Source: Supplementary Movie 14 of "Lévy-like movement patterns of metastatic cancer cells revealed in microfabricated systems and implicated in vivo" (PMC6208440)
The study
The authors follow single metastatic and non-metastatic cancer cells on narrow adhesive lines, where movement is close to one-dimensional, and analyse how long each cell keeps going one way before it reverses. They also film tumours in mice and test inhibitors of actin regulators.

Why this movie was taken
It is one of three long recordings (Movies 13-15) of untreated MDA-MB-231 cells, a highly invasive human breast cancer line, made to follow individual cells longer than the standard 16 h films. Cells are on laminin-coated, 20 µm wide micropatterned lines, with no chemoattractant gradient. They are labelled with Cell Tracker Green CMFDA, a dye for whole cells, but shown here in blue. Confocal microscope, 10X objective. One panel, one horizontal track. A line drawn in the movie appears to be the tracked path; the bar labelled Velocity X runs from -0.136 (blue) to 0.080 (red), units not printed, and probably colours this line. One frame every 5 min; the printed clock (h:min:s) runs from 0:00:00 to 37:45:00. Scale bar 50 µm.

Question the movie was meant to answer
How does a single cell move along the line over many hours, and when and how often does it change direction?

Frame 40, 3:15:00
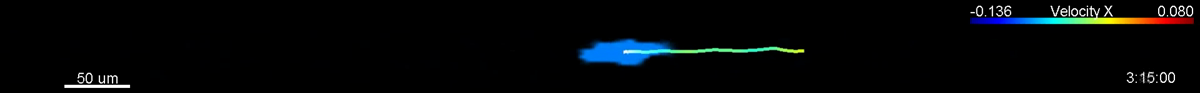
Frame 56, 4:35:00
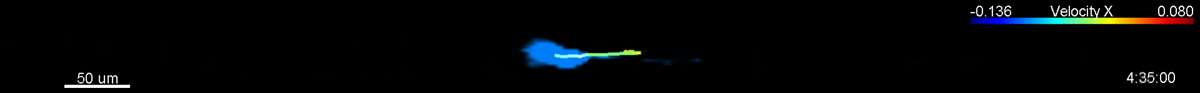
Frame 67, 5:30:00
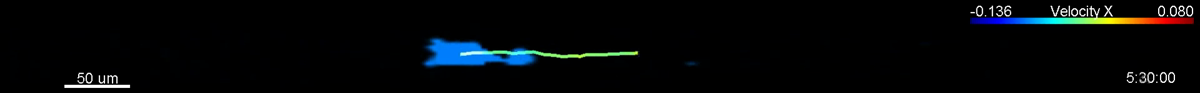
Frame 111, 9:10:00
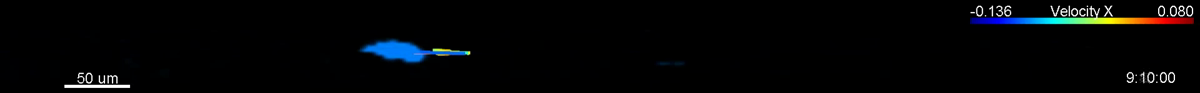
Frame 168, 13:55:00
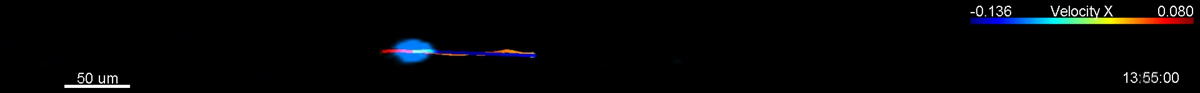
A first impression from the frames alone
The cell sheds tail material at the same place on its outward and return passes, about 29 h apart. Seen: the strand left by about 4:15 and the strand left by 33:15–33:25 lie on nearly the same stretch and the same strip edge, although the cell was moving in opposite directions. Each shedding came with or just after a stall in which the cell stretched to about 100 µm. At 32:10–32:20 the rear had passed the old remnant's position and no spot was visible there; the new strand appeared in that stretch after the rear spread backward from 32:40. My notes treated these as two independent events. Inference: either this spot is unusually adhesive (a laminin defect, or membrane and matrix left from the first pass) and tears tails off, or the second strand is partly the old remnant, held under the cell and exposed again. The first option would make stalls partly substrate-set rather than an internal polarity event. Two coincident events could be chance.

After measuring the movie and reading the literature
A cancer cell sheds tail twice, same place
In one film, one breast cancer cell left a strip of its tail on a 40 µm stretch of its track, came back about 28 hours later and cleared what remained of it, then lost a second strip on almost the same stretch while moving the opposite way; whether the place caused this is untested.

What cannot be shown comes first: whether this place on the track causes tails to tear is untested. It would need imaged laminin, a marked first remnant and many repeat passes. What follows is one pair of events in one cell.

A moving cell must let go at the back. If its rear stays glued while the front pulls, the tail stretches and can tear. In Movie 14 this left a lasting remnant once on the outward run and once on the return, both begun on the same 40 µm of track (2 of 2 lasting remnants found).

On the outward, leftward pass the rear hung at x=687-694 px, the cell stretched to 89-96 µm, and a strand remained along the lower strip edge. Its bright spot shifted within 655-694 px for some hours, then settled at 660 and was still there on return. The returning cell ran over it. Once the rear had passed, the spot was gone: 8,621 grey units before, 263±395 for 45 min after. Uptake and dragging cannot be told apart. The rear then spread back to 674 px, hung, the cell stretched to about 95 µm, and a new strand appeared over 651-708 px on the same edge. The observation is confirmed.

Several measurements count against a special place. The second remnant slid about 50 µm toward the departing cell within 30 min and rested at 727 px. The strands' dye profiles do not match (r=-0.45). Rear pauses over the rest of the track agree only weakly between passes (p 0.06-0.10), centre and front pauses not at all. Movies 13 and 15 show no lasting remnant and no significant recurrence of pauses. Any overlap by chance has p~0.15, a close match ~0.03, both estimated after the fact. In its favour, other long stretches (6 of 8 scored episodes) left no visible lasting remnant, and both ends, edge and rear position match. I put site-bound snagging at about 50%, coincidence at 38%, re-exposed old material at 9%.

The source paper describes step statistics and front-rear synchrony only; some figures were judged from captions. Parts are known: MDA-MB-231 cells leave membrane fragments (PMC7733495) and engulf fibroblast tracks (PMC10431708), and MDCK cells leave footprints on lines (PMC8257581). I did not find the same-cell, same-place repeat. It is a neat single case to test, not an established result.

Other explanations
1. Coincidence, ~38%. For: one pair, post hoc, p~0.03-0.15, no general recurrence of pauses in 3 movies. Against: both ends and the strip edge match.
2. Second strand is mainly the OLD remnant re-exposed, ~9%. For: the old spot vanished under the cell and may have been carried by it. Against: site empty ~45 min (263±395 vs 8,621); strand continuous with the tail in frames 397-398; free material brighter soon after (about 11,000-20,000 in frames 405-423 against about 8,000-12,000 in frames 364-379). Counter-evidence: the display is partly saturated and later values fall to 6,000-10,000, no higher than the old spot, so brightness is weak evidence. A partial contribution is not excluded.
3. Artefact (drift, stuck frames, display), ~3%. Against: no duplicates, old spot fixed to about ±1 px in frames 346-380, strand joined to the cell. Limit: display or focus makes the spot almost invisible in frames 170-340, so shedding then would be missed.

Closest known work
Nearest: PMC7733495 (opened, passages): MDA-MB-231 cells on collagen I leave membrane fragments in their wake, around ~70% of cells. Same: this line tears off material while migrating. Differs: no return pass, no repeat site.
PMC10431708 (opened, passages): MDA-MB-231 adhere preferentially to, follow and engulf membrane tracks left by fibroblasts. Same: this line sticks to and erases remnants. Differs: another cell type made them; no new tail loss there.
PMC8257581 (opened, passages): MDCK cells on 1D lines leave long-lived footprints (at least fibronectin and laminin) that alter later movement. Differs: continuous footprint affecting reversals, not tearing at a point.
PMC9091308 (opened, passages): MCF10CA trails of vesicles and hyaluronan followed by other cells.
Migrasome reviews PMC9023195, PMC11473597 (abstracts only): vesicles left on retraction fibres and taken up by surrounding cells.
Left as new: one instance of the same cell clearing its own remnant after ~28 h and shedding again at that place in the opposite direction. The search covered titles and abstracts of open papers only.

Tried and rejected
Site-bound pausing in general: rear, centre and front dwell profiles of the two passes with circular shifts at three bin sizes (Movie 14), centre dwell in Movies 13 and 15; none reached p<0.05. A naive Spearman p=0.013 was discarded because neighbouring bins are correlated. Bead-by-bead match of the strands: no (r=-0.45). Apparent remnants in Movie 15 (frames 210-299) were blue parts of the drawn track line; Movie 13 gave no convincing peak. The edge tracker of a check was confused by the track line and replaced; a check failed and is not used.

